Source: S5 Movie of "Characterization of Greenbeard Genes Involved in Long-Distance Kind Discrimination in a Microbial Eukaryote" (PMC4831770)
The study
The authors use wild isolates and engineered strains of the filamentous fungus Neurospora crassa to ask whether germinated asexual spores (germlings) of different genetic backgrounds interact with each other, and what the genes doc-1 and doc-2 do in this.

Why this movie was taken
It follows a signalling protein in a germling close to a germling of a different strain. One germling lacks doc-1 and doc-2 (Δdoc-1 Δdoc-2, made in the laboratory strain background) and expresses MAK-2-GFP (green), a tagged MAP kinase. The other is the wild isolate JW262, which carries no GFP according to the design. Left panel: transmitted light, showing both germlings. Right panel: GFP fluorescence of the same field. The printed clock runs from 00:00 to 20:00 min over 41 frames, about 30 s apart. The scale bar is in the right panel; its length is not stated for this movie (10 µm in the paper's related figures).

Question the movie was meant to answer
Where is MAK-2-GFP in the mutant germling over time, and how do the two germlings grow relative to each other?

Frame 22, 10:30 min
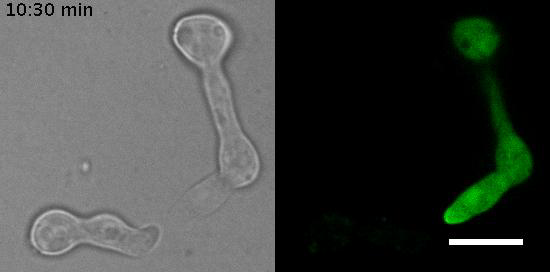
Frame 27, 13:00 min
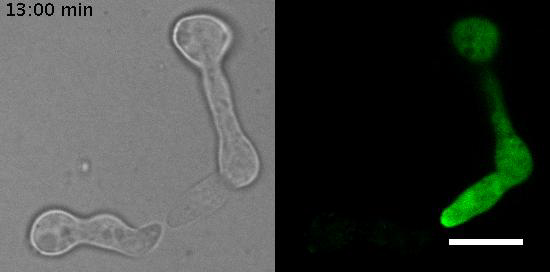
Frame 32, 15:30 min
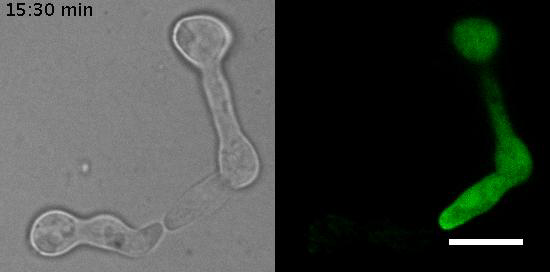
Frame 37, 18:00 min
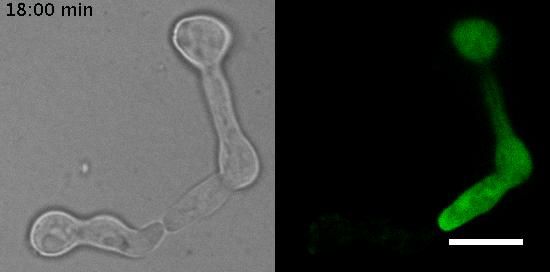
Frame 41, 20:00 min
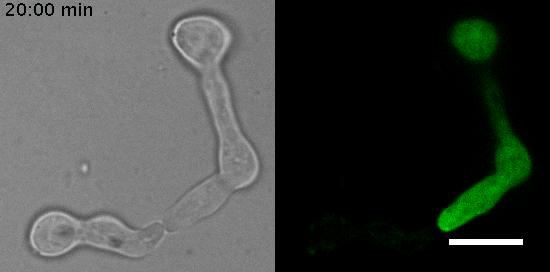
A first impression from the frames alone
On contact the MAK-2 pulse is damped and no lasting patch forms, although the interface keeps changing. Seen: the tips meet at about 14:30 and both almost stop. The pulse expected near 17:00 appears only as a weak diffuse brightening, and the cap is gone by 19:00. Meanwhile the bright line between the tips thins from 16:30 and is lost across the middle of the contact by 18:30. GFP still ends sharply there and JW262 stays nearly dark. Known from compatible pairs: MAK-2 gathers at the contact. Inference: homing and consolidation of the contact may be separable, so this pair may pass the first step and stall at the second. Slow fusion that starts after the movie, or loss of contrast by tilt, remains possible.

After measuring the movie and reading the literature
Kinase pulses fade after two fungal tips touch
In one filmed pair of genetically different fungal seedlings, a signalling kinase pulsed at the growing tip about every four minutes but stayed nearly flat after the tips touched, and no bright patch had formed at the contact when the movie ended about five and a half minutes later.

The decisive tests, a mixing assay, a z-stack, a longer recording and a matched self pair, are missing and cannot be run on this file. Everything below rests on one contact in one movie.

A Neurospora germling lacking doc-1 and doc-2 grows towards a wild isolate of another communication group and touches it. While homing, its tagged MAP kinase, MAK-2, brightens at the tip at 0:00, 4:30, 8:30 and 12:30. The tips meet at about 14:30 and growth nearly stops. From 15:30 the tip varies by only 10 grey levels, against 34-56 in earlier windows of the same length. A zone laid along the contact face agrees: 10 against 32-50. The pulse due near 17:00 is no larger than noise, and no patch appears in this plane.

Some measurements point the other way. The last 2 µm stays about 10 levels above earlier lows. The tip-to-shank ratio climbs from 1.9 to 2.7, into the range of earlier peaks, because the shank dims. Small boxes beside the contact rise in the last three minutes, although the larger face zone does not. A weak late gain is therefore not excluded.

The bright line between the cells falls from 26 to 4 grey levels between 15:00 and 17:00 and then to background, while the wild germling's edges and the upper end of the line hold. This is local, but not evidence of wall loss. The lower end of the line and the mutant's own outline also fade, the GFP edge blurs, and in the compatible pair of S3 Movie the line becomes hard to follow too. No GFP is detected entering the wild germling.

Laboratory pairs oscillate until contact and then gather MAK-2 there; Fig 5C shows the patch in a compatible pair. This contact lacks it, but for 5.5 minutes only. The silence covers almost two of this pair's own cycles, yet is shorter than the published 8-10 minutes. I favour the end of homing, cut off before the next stage. A stall has a precedent: cells lacking gt69-2 lose the pulses when close and form no patch. The cwr checkpoint fits badly, since blocked contacts there keep oscillating.

The paper uses this movie to show that oscillation accompanies homing. I found nothing on events after contact for this pair, and no fusion test with JW262. That homing and consolidation are separable remains a hypothesis.

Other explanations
1. A real post-contact stall of this pair. About 0.15. For: no patch in almost two of its own cycles; Δgt69-2 pairs are a precedent. Against: 1 pair, 5.5 min, no fusion assay.
2. A cwr (second checkpoint) block. About 0.05. The doc mutant was made in the FGSC 2489 background, which is cwr HG1; I did not find JW262's haplogroup. Against: cwr-incompatible contacts keep oscillating and accumulate wall material.
3. Patch or pulse outside the plane. About 0.2 as the main cause of the flat GFP trace; about 0.5 as a main contributor to the lost line. For: shank dimming, fading mutant edge, broadening GFP edge, fading lower end of the contact line. Against: the trace is already flat from f32, before the worst change, and the JW262 edges and upper end of the line hold.
4. Early fusion or wall thinning. About 0.05, not shown. GFP still ends sharply. In compatible S3 the line also becomes hard to follow soon after contact, so line loss is not specific to this pair.

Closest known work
Nearest: PMC8092235 (opened; text, not its figures). In Δgt69-2 self pairs MAK-2 oscillates while homing, is no longer seen at the tips in close proximity and does not gather at the contact, with wall dissolution blocked; wild-type pairs do gather it. Same: pulses, then neither pulse nor patch. Different: genotype, timing (here the last pulse is about 2 min before contact) and a block proven there. Left as new: only one example, in a doc-mutant/JW262 pair, of the same sequence, with outcome unknown.
Others opened: PMC7159315, cwr-blocked contacts keep oscillating, the opposite; PMC4238974, HAM-5, the MAK-2 scaffold, stays at the contact until mixing; PMC13075794, SO accumulates at contact and EOP-1 goes on oscillating there; PMC12561907, post-contact pore work, no match found in the passages read; PMC9550227, cwr haplogroups, no JW262; PMC10522335, oscillations in Arthrobotrys flagrans; PMC4831770, the source.

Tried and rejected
Bleaching as cause of the flat trace: mid-tube GFP equals earlier troughs; shank and conidium do dim, unexplained, probably focus. A patch shifted round the tip: none in the angular map or the contact-face zone. A true weak pulse at 17:00: within noise in absolute signal, not settled by the shank-normalised ratio. GFP transfer: not detected. Global defocus as sole cause of the lost line: JW262 edges and upper end hold, though the lower end fades. The frame 15 refocus precedes contact by over 7 min. A cwr block could not be tested.

